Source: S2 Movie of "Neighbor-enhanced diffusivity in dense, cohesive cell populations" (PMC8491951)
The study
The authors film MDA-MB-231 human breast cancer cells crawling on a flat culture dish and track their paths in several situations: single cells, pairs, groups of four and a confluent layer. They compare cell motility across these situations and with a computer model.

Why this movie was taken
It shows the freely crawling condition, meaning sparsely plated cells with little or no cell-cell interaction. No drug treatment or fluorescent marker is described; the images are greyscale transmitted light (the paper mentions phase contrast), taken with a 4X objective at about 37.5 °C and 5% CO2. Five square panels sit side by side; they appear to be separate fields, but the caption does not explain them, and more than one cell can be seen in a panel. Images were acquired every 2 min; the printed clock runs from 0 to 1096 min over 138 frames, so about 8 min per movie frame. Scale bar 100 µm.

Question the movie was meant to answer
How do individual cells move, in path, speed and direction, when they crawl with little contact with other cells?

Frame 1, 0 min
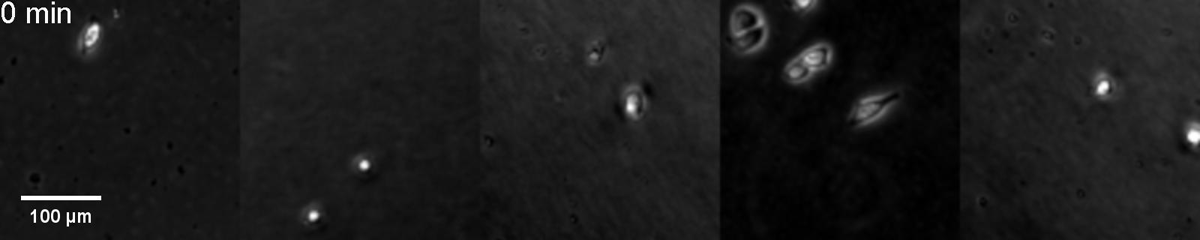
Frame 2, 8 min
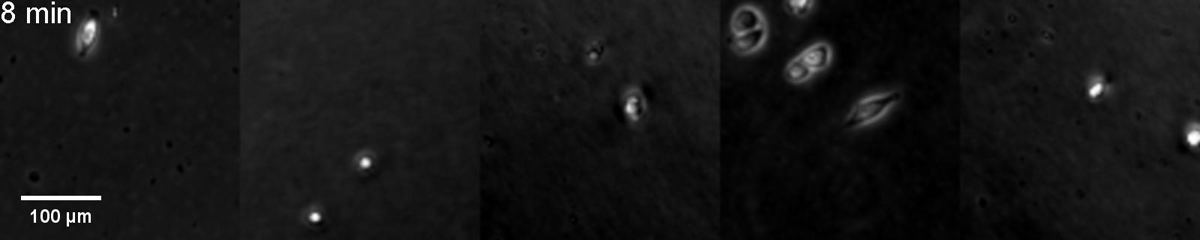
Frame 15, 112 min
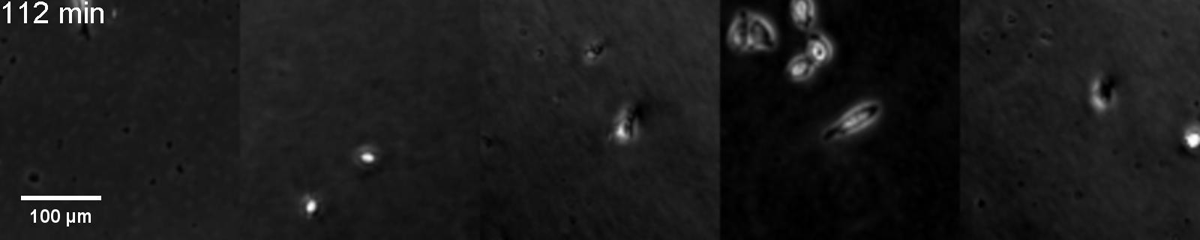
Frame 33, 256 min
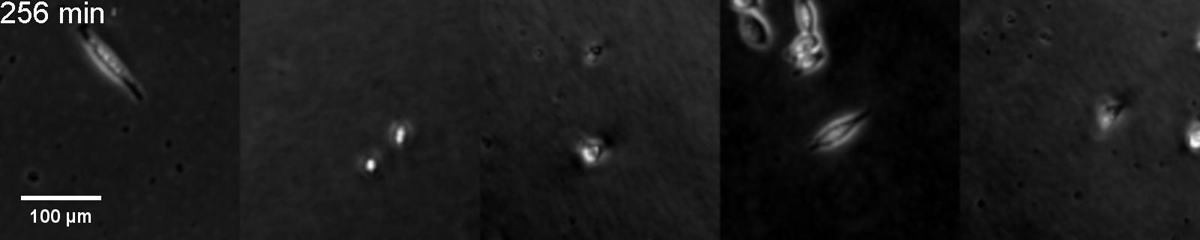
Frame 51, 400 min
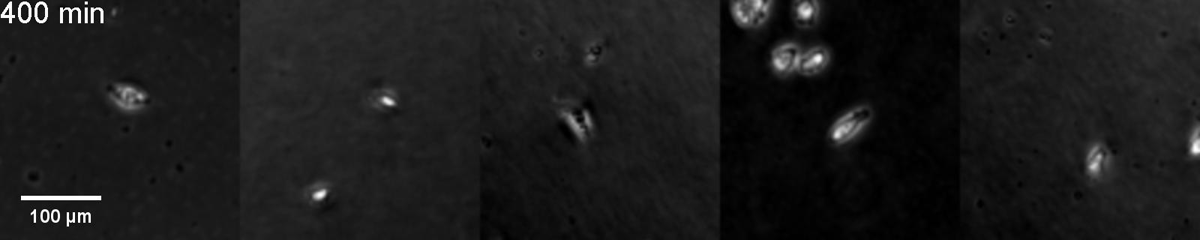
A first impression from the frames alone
A spindle keeps one axis for 18 h even through short, oval phases. The long axis stays near lower-left to upper-right while the ends alternately extend and retract. It regrows along much the same axis after shortening (752 to about 896 min, and 1064-1096 min). Balanced pulling explains the poor travel but not why the axis survives loss of both long processes. Retained adhesions, retraction fibres, a stable microtubule or nuclear axis, or a groove in the dish could store it.

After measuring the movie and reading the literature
One cancer cell keeps its axis 18 hours
One of five measured breast cancer cells on a flat dish kept its long axis within a narrow range for 18 hours, and moved to and fro along it, even while its tapered ends were briefly drawn in; what holds the axis is not known.

What cannot be answered comes first. No marker, dish-surface image or cutting experiment exists for this movie, so what holds the axis is untested, and it is seen in one cell.

What is seen: one of five measured cells, the spindle in the fourth field, kept its long axis near 40° for 18 hours, with a spread of 5-8° by three measures. Four cells in the other fields gave orders of 0.21-0.58 against 0.98. Some are rounder or less cleanly outlined, which inflates their turning, but elongated frames alone still give 0.45-0.59 in three of them. The axis is not locked: it turns 0.7-1.1° per hour.

Shortening seldom disturbs it. In eight of nine episodes the axis afterwards was within the cell's ordinary variation; after the longest late one it had moved 10.3°. The first reader's phrase 'loss of both long processes' is only partly right. Of 12 short frames inspected, nine still show a stub or notch on the axis and three do not.

The cell also moves along its axis. With a 7.5-pixel field drift removed, its outline centre covers 74 µm lengthwise with only 1.9 µm spread sideways, and reverses repeatedly. Growth and shrinkage of the ends contribute, because the nucleus was not tracked.

Is there a groove? None was detected beyond the cell, with a test of modest sensitivity, and texture there has no matching direction. The body lies about 10° differently early and late at two of three shared positions, only 5° at the third. That argues against a rigid straight guide but not a curved or shallow one, and the ground under the cell could not be inspected.

The favoured inference, at about one half, is regrowth from residual attachments at the poles. It has mixed support: one regrowth visibly starts from a stub, yet the axis also returned after frame 95, when no outer stub was visible, and shifted after frame 134. An internal store or a dish feature remains possible.

The nearest paper is PMC8257581, where cells on printed lines oscillate and follow their own footprint; retraction fibres as shape memory are known after mitosis (PMC7614879). What is left as new is a single case on a dish with no described pattern. The source paper, in Fig 1 and the passages and letters read, plots paths, not body axes; letter s019 was not opened. S1, S3 and S4 hold no lone cells. The random-walk p of 0.017 is biased low, so slow rotation is not firmly excluded.

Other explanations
1. Scratch, groove, fibre or chemical stripe in the dish (0.3). For: narrow path and one exceptional cell. Against: no line on the path's continuation (contrast 0.57 and 0.45 grey levels, ratios 1.1 and 1.2; an injected line of 1 grey level gives 2.5 and 2.3, so sensitivity is modest); cell-free texture axis 88-115°, coherence about 0.1. Body angle at the same dish position differs early and late by about 10.5° in two bins (33.1 and 32.7° against 43.6 and 43.2°), but only 5° in the next (37.7 against 42.8°), and late frames are rounder. The ground under the cell was not testable. Against my use of this: path direction by block (34, 30, 40, 41°) does not follow body angle exactly (36, 35, 42, 44°), and a curved guide could give such changes. A faint spot by the upper tip seems dish-fixed; debris, texture and cell deposit are not separated.
2. Internal store: microtubule, centrosome or nuclear axis (0.15). Untested; 3 short frames without outer stubs leave it open.
3. Slow rotation without any special store (0.05). Sign-randomised walk of its own steps gives so small a spread in 1.7%, but measurement noise inflates that null, so the true p is larger.
4. Imaging artefact: unlikely; three axis measures agree and the same method reads turning in 4 other cells.

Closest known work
Nearest: PMC8257581 (opened): MDCK cells oscillate on printed fibronectin lines and are attracted to their own footprint. Same: reversals on a line. Differs: imposed lines, another cell type. Left as new: one unguided-looking MDA-MB-231 cell, on a dish with no described pattern, keeping its body axis through shortening.
PMC7614879 (opened): retraction fibres and adhesions store interphase shape and guide respreading. Differs: mitotic rounding, MCF10A.
PMC8963884 (opened): nucleus-Golgi axis sustains protrusion direction in RPE1. Differs: front-rear persistence.
PMC5997297 (opened): MDA-MB-231 move with very low persistence on flat gelatin and are guided in microchannels. Differs: no spontaneous one-line shuttling in passages read.

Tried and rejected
Low-threshold mask merged halo with neighbours (frames 77, 83, 120); replaced by adaptive mask plus two other axis measures. First field-1 track failed; redone. A 41.5° background-stripe axis, which would have favoured a groove, disappeared after masking cells and correcting drift. Dark-speck drift tracking was unreliable; whole-background registration used. One drift run failed. I withdraw my earlier stronger statements that motion lay on already covered ground (not computed) and that path and body rotate together (agreement is loose).

